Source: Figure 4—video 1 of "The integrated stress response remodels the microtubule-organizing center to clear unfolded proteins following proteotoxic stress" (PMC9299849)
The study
The authors replace the translation factor eIF2α in cultured mouse skin squamous cell carcinoma stem cells with a myc-tagged normal version (S51, ISR-competent) or one that cannot be phosphorylated at serine 51 (S51A, ISR-null), and test what the ISR does when cells face and recover from proteotoxic stress.

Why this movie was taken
It is the unstressed (vehicle, no bortezomib) comparison in a microtubule regrowth assay. Left panel, S51; right panel, S51A. Red is SiR-tubulin, a cell-permeable, docetaxel-based dye that labels microtubules. Cells were treated with 13 µM nocodazole for 20 min to depolymerise microtubules, washed, and put in fresh medium with SiR-tubulin before imaging. Spinning-disk confocal, 63x oil objective, 1 µm z-steps; the methods give one stack every 2 s for 7 min, and the printed clocks run from 0 to about 7 min. Scale bars 10 µm.

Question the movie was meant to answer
In unstressed cells, how do microtubules behave over time after nocodazole is removed, and do S51 and S51A cells differ or not?

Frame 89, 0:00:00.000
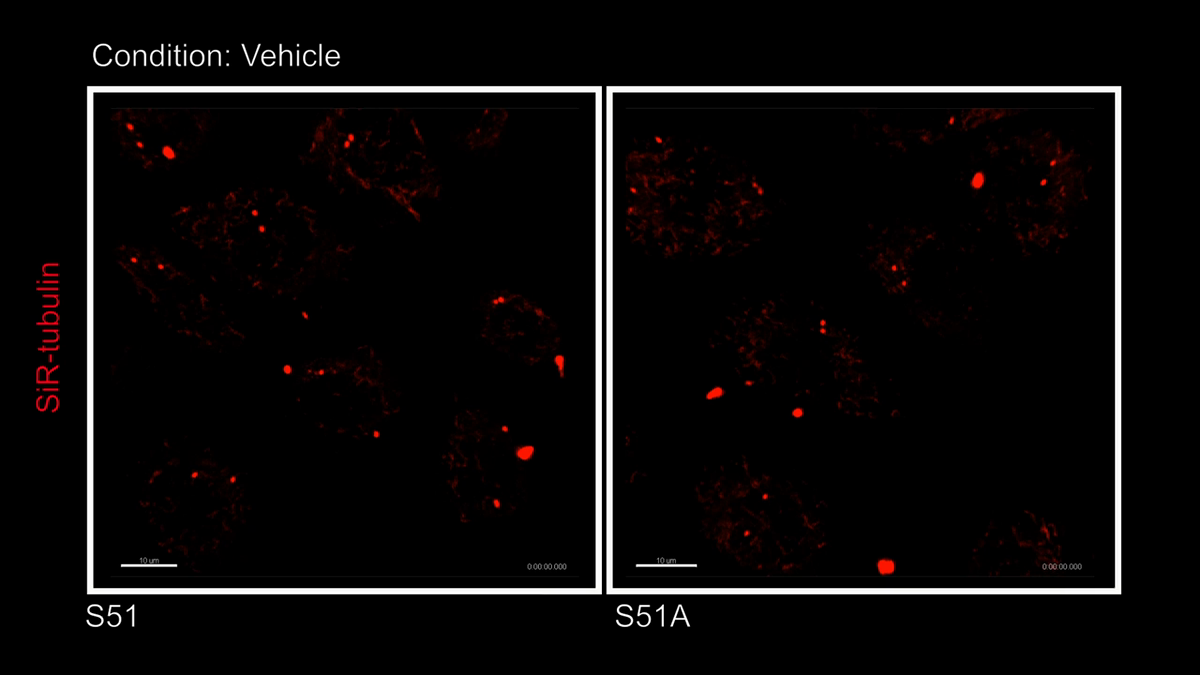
These squamous carcinoma stem cells are just beginning to rebuild a microtubule network that nocodazole has taken apart. Microtubules are polymers of αβ-tubulin that constantly grow and shrink. In interphase animal cells, γ-tubulin complexes at the centrosome, and often at the Golgi, seed new ones, and the resulting array carries cargo and supports cell shape and migration. Nocodazole binds tubulin and blocks assembly, so dynamic polymer is lost; washing it out frees the subunits to polymerise again, which tests nucleation and growth. Here the question is whether cells unable to phosphorylate eIF2α (S51A) rebuild differently from S51 cells without stress.

At clock zero, both genotypes have only sparse, short, faint SiR-tubulin fragments scattered through the cytoplasm, with no long radial array. These could be drug-resistant remnants or polymer formed since washout. Many cells carry one or two compact bright dots, often paired, probably centrioles, whose stable microtubules are known to resist nocodazole; no clear asters surround them yet. The larger bright bodies are probably midbody remnants or dye aggregates. A few S51 cells keep longer filaments near their edge, but otherwise the starting states look similar. Because SiR-tubulin is docetaxel-based, it reports polymer and may itself favour stability.

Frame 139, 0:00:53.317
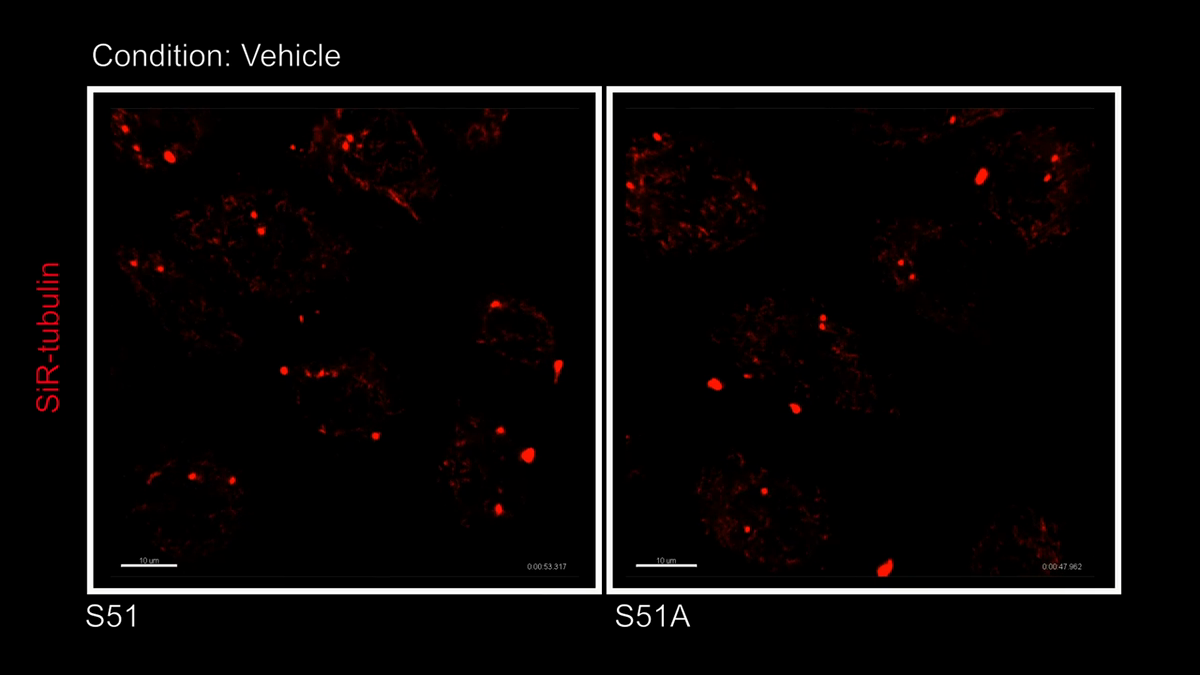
Both genotypes are still in an early, slow phase of recovery: over roughly the first 50 s polymer rises a little from a very low base, and no cell builds a radial array. The centriole-like dots brighten in both genotypes, by a median of about 1.7-fold in S51 cells and 1.6-fold in S51A cells. The two dots in the large S51A cell with the densest fragments roughly double. Most dots stay compact, so this could be the first centrosomal nucleation or SiR-tubulin still binding stable centriole walls. One S51 cell thickens a short row of bright spots beside its dot, and another gains a short curved segment, which look more like new polymer. Scattered fragments also become more distinct, clearly so in the large S51A cell.

Interphase microtubules in other cells can grow several micrometres per minute, so the lack of long filaments suggests that nucleation or residual nocodazole is limiting. The S51 field gains slightly more signal overall, but the dots themselves give no lead to either genotype.

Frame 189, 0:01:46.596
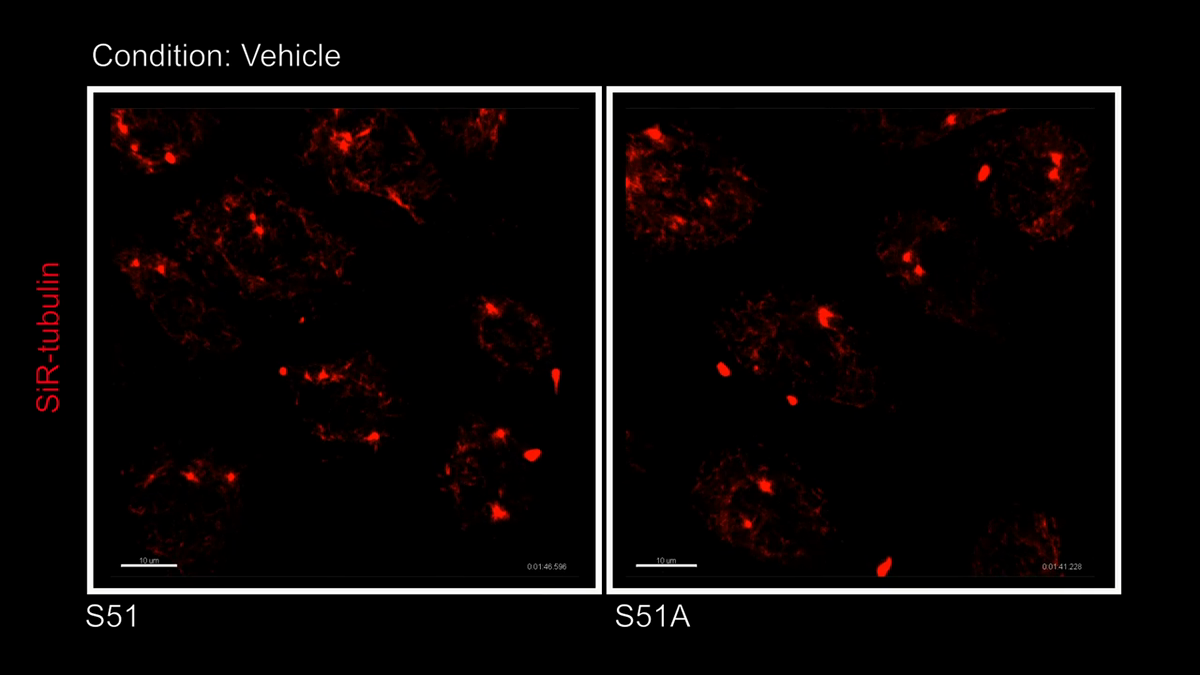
Centrosomal nucleation has now clearly switched on in both genotypes. Polymer gathers around the compact dots, modestly at first and more strongly in the second half of the interval. In one S51A cell, a tight pair swells and merges into a small spiky aster; in S51 cells, several dots gain ragged halos. This strengthens their identification as centrosomes or centrioles, with γ-tubulin complexes in the surrounding material probably seeding growth as nocodazole leaves the cells.

The bright bodies outside the cells do not grow similarly, so dye loading alone is an unlikely explanation, though their saturated signal makes them an imperfect control. Within single cells, some dots gain more than others, perhaps because they hold different amounts of nucleating material.

Cytoplasmic fragments also become denser, suggesting non-centrosomal nucleation or elongation of remnants. Neither genotype has long radial microtubules yet. The foci of the two genotypes are level until about 1:20; then those in S51A cells pull ahead, gaining about 2.7-fold over the interval against about 2-fold in S51 cells.

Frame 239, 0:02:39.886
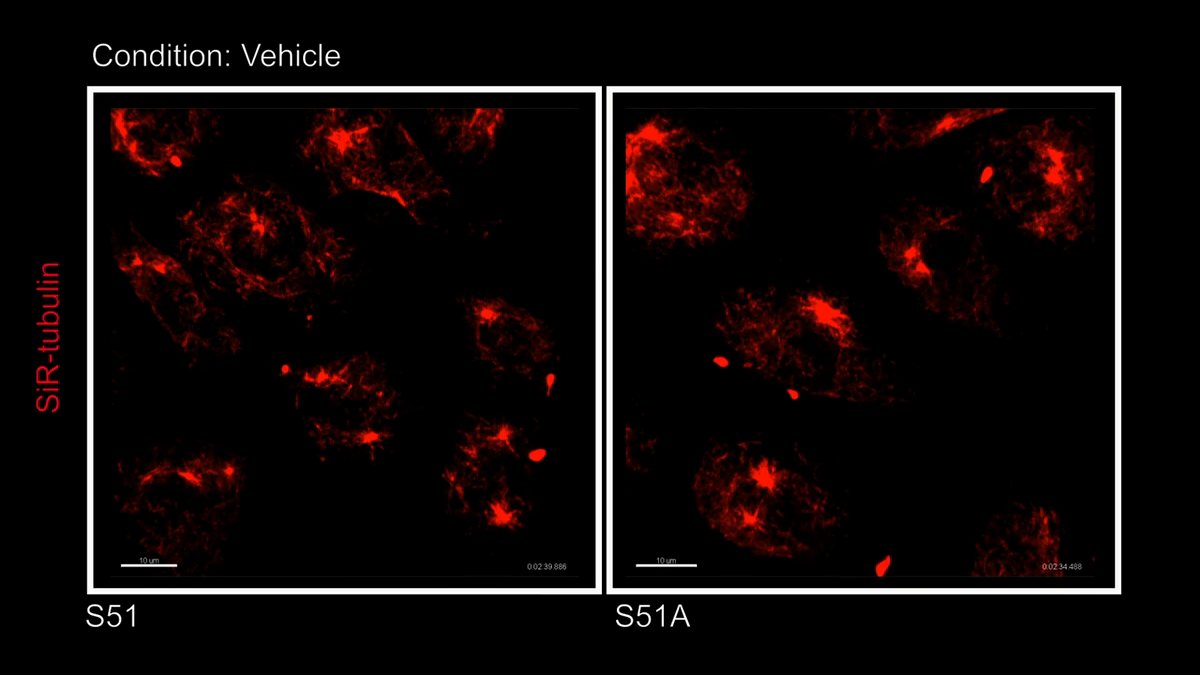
Regrowth has moved from seeding to elongation in both genotypes: centrosomes now send out microtubules as true asters, most strikingly in S51A cells. In the S51A cell whose paired dots had merged, the aster widens steadily, its spiky edge advancing about 2 µm in under a minute. Another S51A cell forms a large and a smaller aster around its two foci. S51 cells also build asters, but these are mostly smaller; in one, short rays surround the centrosome while longer filaments curve around the nucleus.

Cytoplasmic polymer thickens at the same time. The large S51A cell expands two strong asters at the side cut by the field edge, yet also fills with mesh on the far side of the nucleus that does not visibly trace to them, consistent with non-centrosomal nucleation or remnant elongation. Falling nocodazole probably leaves more tubulin free to assemble at both kinds of site.

S51A asters are now ahead in this field: their bright cores cover about twice the area of those in S51 cells (medians near 11 and 5 µm²). With few cells, saturated centres and possible differences in dye uptake, this is not yet a genotype effect. Most arrays still fall short of the cell edge.

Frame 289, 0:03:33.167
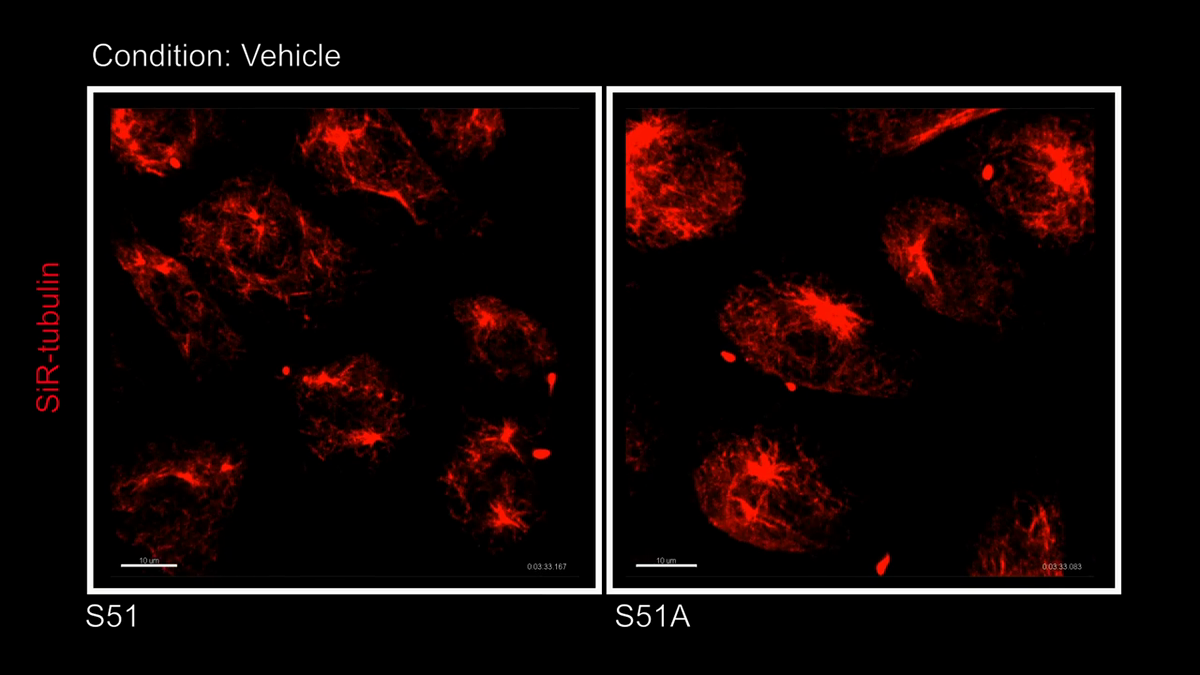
Both genotypes are now joining their asters to the cytoplasmic polymer, so separate seeding sites are becoming a cell-wide network. S51A cells add polymer at the fastest pace seen so far, their SiR-tubulin signal rising about 1.8-fold in this interval against about 1.5-fold in S51 cells. In the S51A cell with the broad aster, rays lengthen by roughly 2 µm and run into a thickening mesh that follows the cell margin and outlines the nucleus. Its neighbour with two foci grows distinct rays, and in a third cell polymer lengthens from the centrosomal region along the nucleus.

S51 cells do the same more modestly: the cell with two separated asters extends longer rays, and another strengthens a filament bundle along its edge. In both genotypes the gain is steady, without a sudden step. Elongation probably dominates as nocodazole leaves, although continued non-centrosomal nucleation and dye binding could also thicken the mesh.

The S51A lead widens here, but larger starting asters and unequal dye uptake could produce it without faster growth of individual microtubules. Regrowth is plainly intact in both, so eIF2α phosphorylation isn't required for it here.

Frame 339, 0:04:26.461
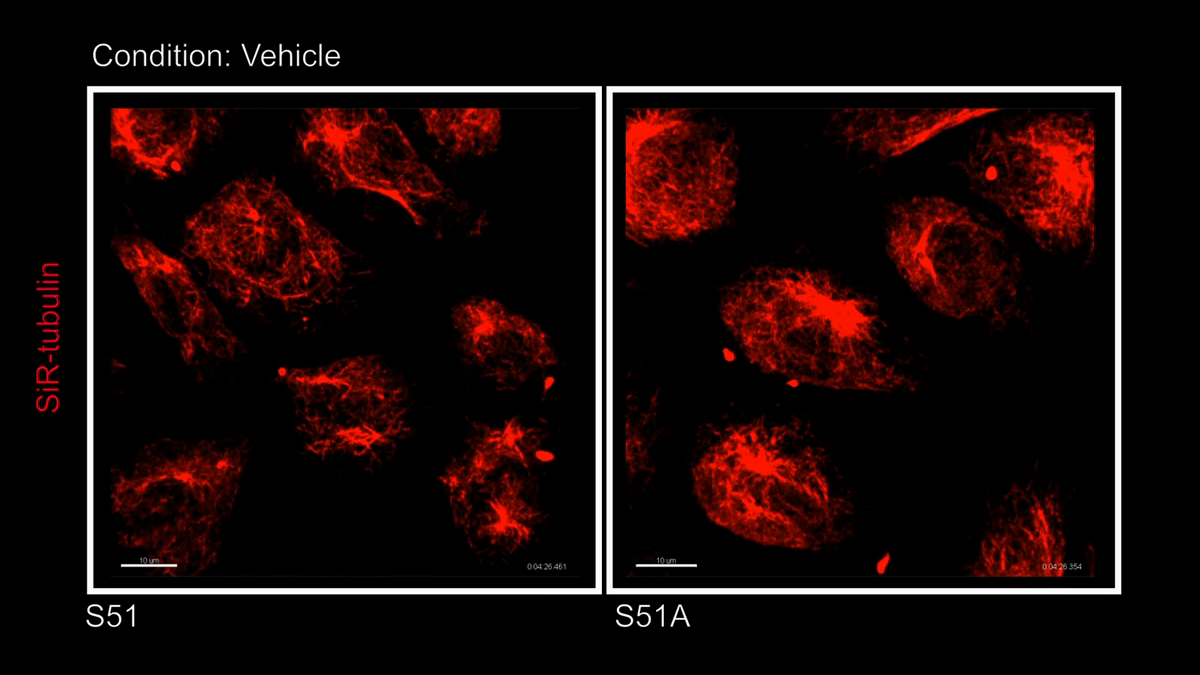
Both genotypes are now knitting asters and scattered polymer into a continuous interphase-like network, at a similar proportional pace: SiR-tubulin signal rises by roughly 40% in each. In the S51 cell with a central aster, short pieces give way to long, curved filaments that ring the nucleus and follow the margin. Its neighbours fill in similarly, and the cell with two separated asters also thickens between them.

In S51A cells, the broad aster's dense core keeps lengthening, from about 11 to 15 µm along its long axis, while the surrounding mesh thickens. In the two-focus cell, rays lengthen toward the edge, and the smaller focus remains visible but becomes enmeshed in crossing filaments. Polymer gain is therefore increasingly spread through the cytoplasm, without having stopped near the centrosome. Elongation of existing microtubules probably drives it; these may bend when they meet the cortex or are pulled by motors. Non-centrosomal nucleation and continued dye binding could contribute.

S51A cells remain brighter around their centrosomes and in total, so S51 cells have not yet closed the gap, but the same kind of mesh is forming in both.

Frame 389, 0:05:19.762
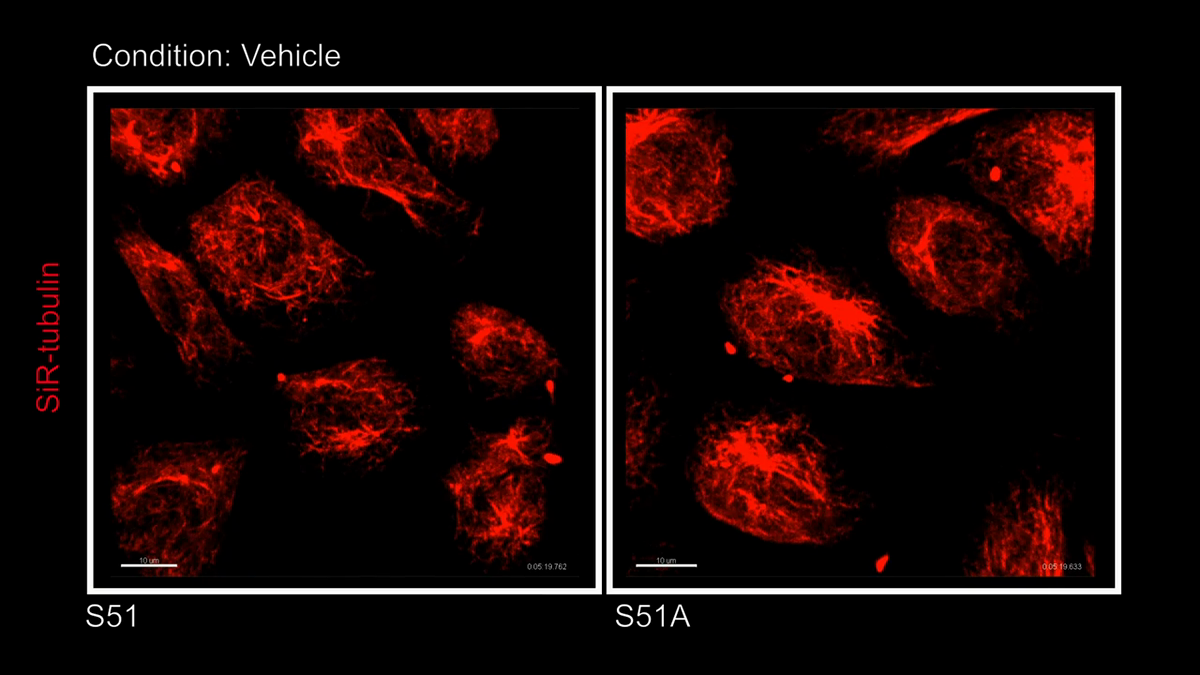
The microtubule array now spans most of each cell, but the two genotypes are at different points: S51 cells still add polymer at nearly their fastest pace, while most S51A cells are slowing toward a plateau. In S51 cells, the central-aster cell packs more curved filaments around its nucleus and toward its margins. In the S51 pair of asters, the lower one loses its tight core as longer rays spread outward. These two asters may belong to closely apposed cells rather than one, since a dark cleft remains between them.

In S51A cells, the broad aster becomes more elongated, with rays fanning along the upper margin and thin filaments extending into the tapered end. The two-focus cell's main aster also opens into longer, overlapping rays. Elongation probably still dominates, with release from centrosomes or motor-driven sliding perhaps helping to spread polymer. The S51A slowdown is what would be expected if assembly is approaching balance with free tubulin, though dye saturation could look the same.

S51A cells stay brighter near their centrosomes, but network extent is becoming similar in both, so without stress, losing eIF2α phosphorylation causes no obvious regrowth defect.

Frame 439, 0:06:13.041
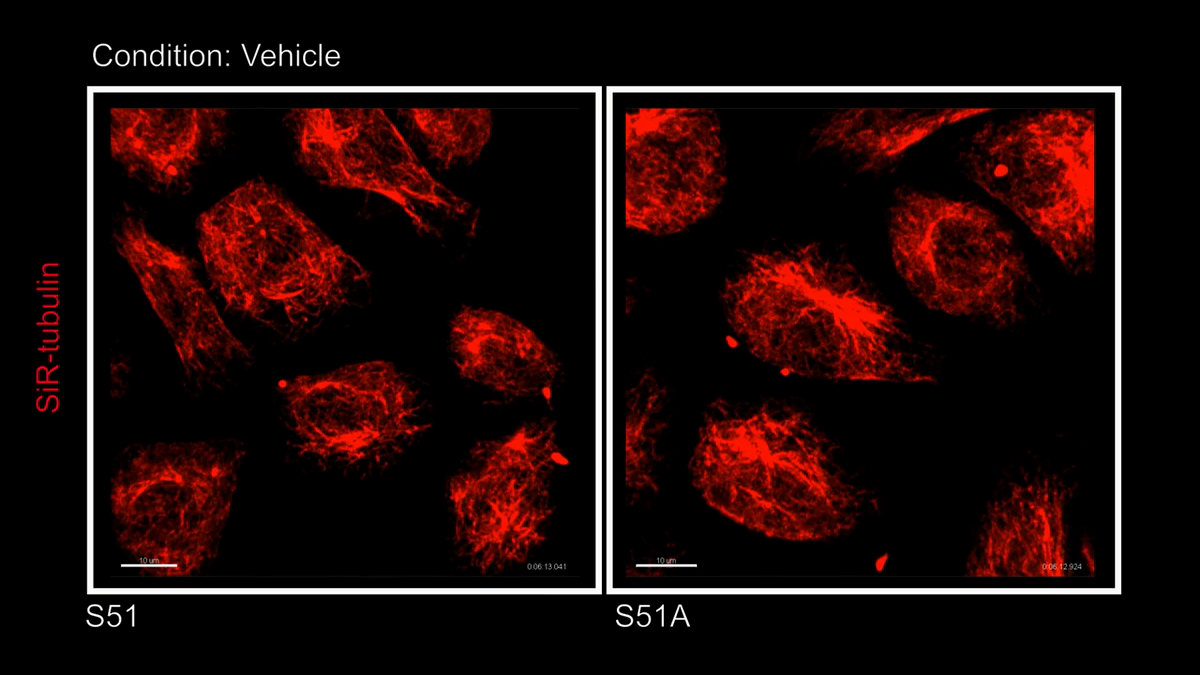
S51 cells are still adding polymer, about 15% in this interval, while S51A cells add less than 10%; in both, filaments spread from the centrosome and align with cell shape. In S51 cells, the central aster loses its obvious rays, leaving a small central focus amid curved filaments around the nucleus and margin, and the narrow elongated cell gains longer filaments along its axis. Between the paired asters, filaments gradually fill the dark cleft, so my suggestion of two apposed cells looks less likely, though overlap isn't excluded.

In S51A cells, the broad aster stays solid and extends further along the cell, with separate rays splaying from its ends, whereas the core of the two-focus cell loosens into separate rays. A straight filament or bundle strengthens along the tapered cell's lower edge. Continued growth, centrosomal release and motor-driven sliding could all contribute. The large S51A cell is drifting out of the field, so its falling total signal isn't depolymerisation.

S51 cells are catching up in total polymer because S51A cells are near their plateau, so the earlier S51A lead looks like a difference in timing or labelling rather than in what the cells can build.

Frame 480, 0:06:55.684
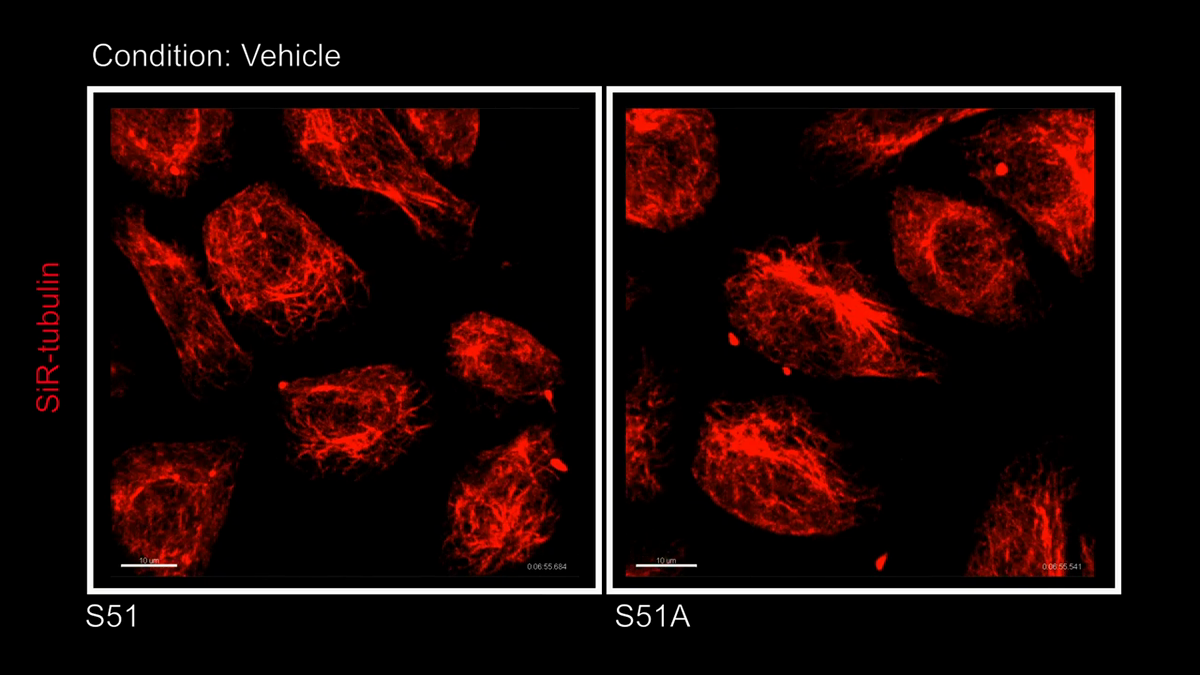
Both genotypes are approaching a steady interphase-like array. S51A cells now mostly rearrange polymer they already have, their signal rising only 1–3%, while S51 cells still add a little, about 9%. In S51 cells, long curved filaments wrap the nucleus and reach the margins of the central-aster cell, while filaments cross much of the former cleft between the paired asters, favouring a single cell.

In S51A cells, the broad aster's core gradually becomes two dense clusters joined by a thinner bridge, with rays splaying from the one nearer the tapered end. Its originally paired centrioles may be separating, though they can't be followed inside the saturated core, or motors may be sliding bundles apart. In the two-focus cell, some filaments near the lower margin fade while others stay prominent, consistent with turnover or movement out of focus. Another cell's perinuclear arc softens into a mesh around the nucleus.

S51A cores remain brighter, but total signal in the two fields is now within about 5%, and both genotypes rebuilt cell-wide networks within seven minutes. Without stress, then, eIF2α phosphorylation appears dispensable for regrowth, though a few cells cannot exclude a modest rate difference.

